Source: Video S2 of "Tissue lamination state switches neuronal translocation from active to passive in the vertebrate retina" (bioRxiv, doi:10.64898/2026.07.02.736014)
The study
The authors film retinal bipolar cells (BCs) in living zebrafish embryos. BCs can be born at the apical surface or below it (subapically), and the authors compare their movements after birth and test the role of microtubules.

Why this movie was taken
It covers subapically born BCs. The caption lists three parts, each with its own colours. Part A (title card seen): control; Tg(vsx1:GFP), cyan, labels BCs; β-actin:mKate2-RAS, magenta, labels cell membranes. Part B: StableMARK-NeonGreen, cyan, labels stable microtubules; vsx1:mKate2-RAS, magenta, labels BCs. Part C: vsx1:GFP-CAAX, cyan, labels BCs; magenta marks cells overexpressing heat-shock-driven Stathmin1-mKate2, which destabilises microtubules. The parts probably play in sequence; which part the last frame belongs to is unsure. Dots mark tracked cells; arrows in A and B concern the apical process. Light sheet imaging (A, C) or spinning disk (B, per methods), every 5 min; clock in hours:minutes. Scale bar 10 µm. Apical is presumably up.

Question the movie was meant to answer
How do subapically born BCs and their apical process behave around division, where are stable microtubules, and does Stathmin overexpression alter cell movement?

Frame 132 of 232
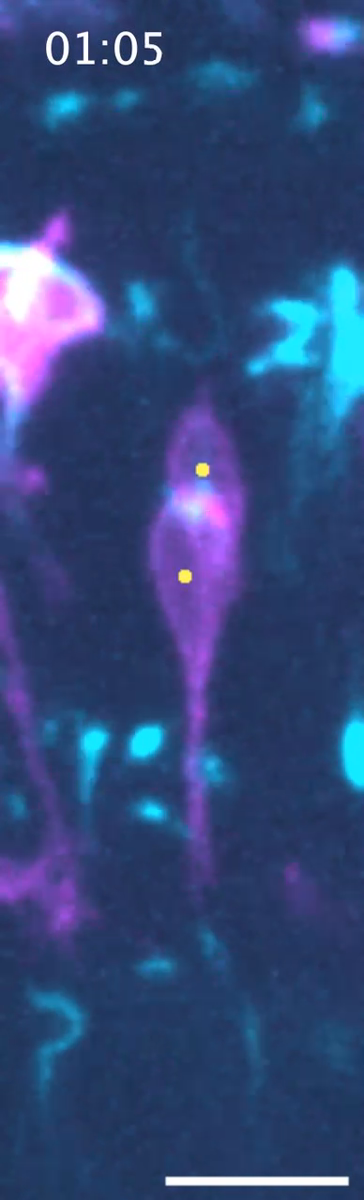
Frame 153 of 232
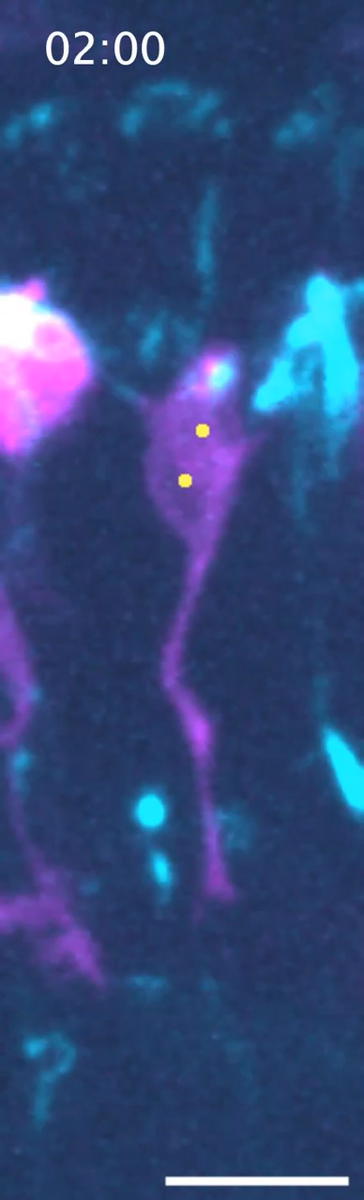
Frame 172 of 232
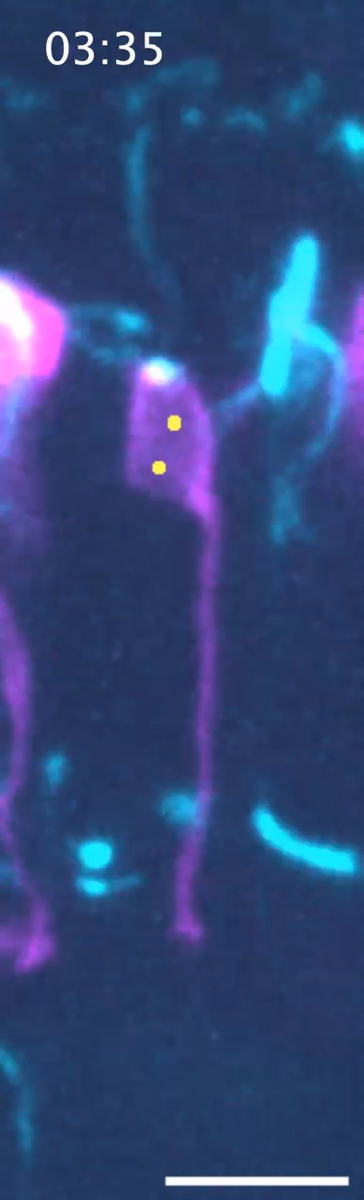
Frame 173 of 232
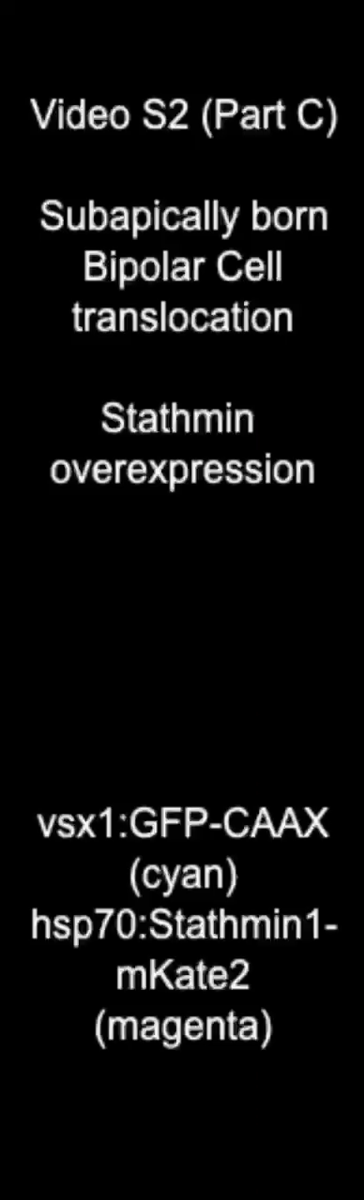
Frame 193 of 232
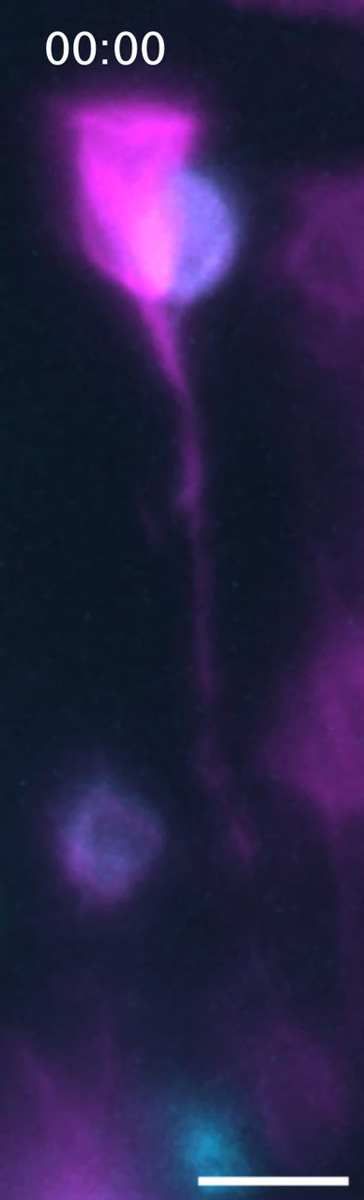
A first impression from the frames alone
Sideways StableMARK strands assemble at the depth where the pair stops climbing. Seen: by 02:00 a thin StableMARK strand runs from beside the bright neighbour toward the pair. At 02:30-03:35 two roughly lateral strands and a bright spot bridge this gap near the level of the apical cap. At 03:35 a strand from the StableMARK-bright neighbour on the other side also points to the soma. The pair's independent climb ends as its cap reaches this level. Inference: these may be neurites of the nascent outer plexiform layer, from horizontal or bipolar cells, and the apical cap may dock there. This would offer a stop signal for soma movement. Chance overlap is possible, as no vsx1 signal identifies the strands' owners.

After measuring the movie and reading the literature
Young bipolar cells stop at existing sideways fibres
In the one fish bipolar-cell pair that could be tested, the cells stopped gaining on a band of sideways microtubule-rich material that was already there before their mother cell divided, so the band did not form as they stopped, and nothing shows that it stopped them.

What cannot be tested comes first. There is one StableMARK-labelled subapical pair, probably shown as a substack projection, with no owner marker and no perturbation. Contact, strand identity and cause are therefore open, and no other movie of the paper can repeat the test.

The first reader saw sideways microtubule strands assemble where a newborn bipolar-cell pair stopped rising, and proposed a stop signal from the nascent outer plexiform layer.

The strands are real. Between the left neighbour and the cap they keep to one depth, while a strip 4-8 um deeper has essentially no bright signal. They recur through many distinct frames.

The depth match is real but looser than first stated. With the cap side of the gap excluded, the tip gains on the band at 10.3 um/h until about 100 min and then drifts slowly the other way (-1.2 um/h). From then on it is within 1 um in 15 of 24 frames and within 2 um in 23 of 24. The right neighbour gives a break at 95 min, so the stop is relative to the local tissue and not specifically to the strands. Against the apical spots the tip keeps rising until about 150 min and then sinks; the cells and their layer move together.

The proposed order is wrong. Bright material occupies the band in 7 of 7 frames before division. Its thresholded area is 13.0 um2 then and 14.4 um2 at the end, and the rise in density mostly reflects a gap narrowing from 4.8 to 3.1 um. A modest brightening and reshaping into strands does occur, after the tip arrives. The right-hand strand becomes distinct only from about 03:15 and meets the soma flank.

The simplest inference is that this is an early neurite layer under which bipolar somata normally settle. In 1 of 1 control pair in Part A, the apical end flattens at the photoreceptor boundary and sends out a thin sideways vsx1-positive process. The photoreceptor layer or crowding is thus an equally good ceiling, and bipolar cells are possible strand owners. So are horizontal cells, which spread tangentially near the forming layer at a similar stage.

The source paper does not discuss the strands. Figure 3G shows the early spot unmarked and ends at 135 min; Figure 2E shows apically born cells. The text reports passive movement and fine positioning.

Verdict: a real, largely ordinary landmark of retinal layering. The bystander reading is favoured; a causal role has little support.

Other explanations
These overlap with the best explanation and do not sum to 1.
1. Photoreceptor layer or crowding is the ceiling; neurites are bystanders (about 50% as cause). For: 1 of 1 Part A pair ends flush with the photoreceptor boundary; the stop also appears relative to neighbouring cells (break 95 min), so the band is not a special reference. Against: in Fig 3G the Part B cap at 135 min lies below the drawn photoreceptor boundary. Untested by perturbation.
2. Strands as stop signal or docking site (about 6%). For: depth match and prior presence. Against: brightest strands come after arrival; right strand meets the flank; tip and band then move together; n = 1; no z.
3. Chance overlap in projection (about 20%). For: projection, mosaic label. Against: tip within 2 um of the band in 23 of 24 late frames, though any two structures in the same layer would do this.
4. Owner of the strands: left vsx1-positive neighbour, horizontal cell or photoreceptor; undecided. The left strands look green-only; thin dendrites could have undetectable red. Red on the detected right strand is 16-26 grey levels at 03:20-03:35 versus 2-4 off it, but similar values occur in some earlier frames where no strand is distinct, so it is not evidence of identity.
5. Repeated frames or display artefact: rejected.

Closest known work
Nearest: PMC4529032 (opened, passages): zebrafish horizontal cells migrate apically, divide at or en route to the forming OPL, flatten and move tangentially there at about 50 hpf. Same place and similar stage; it does not follow bipolar somata arriving. Left as new: one pair's apical tip keeping pace with a pre-existing StableMARK band at that level.
PMC9208757 (opened, passages): horizontal cells take radial and tangential routes through the crowded inner nuclear layer, also in vsx1:GFP fish. Plausible strand owners; different question.
PMC7237215 (opened, passages): mouse OPL forms from cone axons and horizontal-cell neurites, bipolar cells join later. Same idea of an early neurite layer; no soma arrest.
PMC6562337 (search abstract only, not opened): bipolar dendrites in regenerating zebrafish retina.
The paper's reference 16 on subapical divisions was not found in the open corpus.

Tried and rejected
The first gap measure suggested StableMARK rises from 12 to 20 units; most of this is gap narrowing. I first described the tip as staying within about 1 um of the band; the count is 15 of 24 frames within 1 um, 23 of 24 within 2 um. I tested whether cap glow created the match by excluding the cap side of the gap; the break stayed at 100 min. Automatic cap-spot tracking failed early (mitotic signal, dots), so the soma tip in red was used. Right-strand auto-detection found signal in every frame, so its onset rests on inspection. One script failed and was rerun. The apical-spot reference is noisy (1-2 um), but its later break (150 min) is reported as contrary evidence.

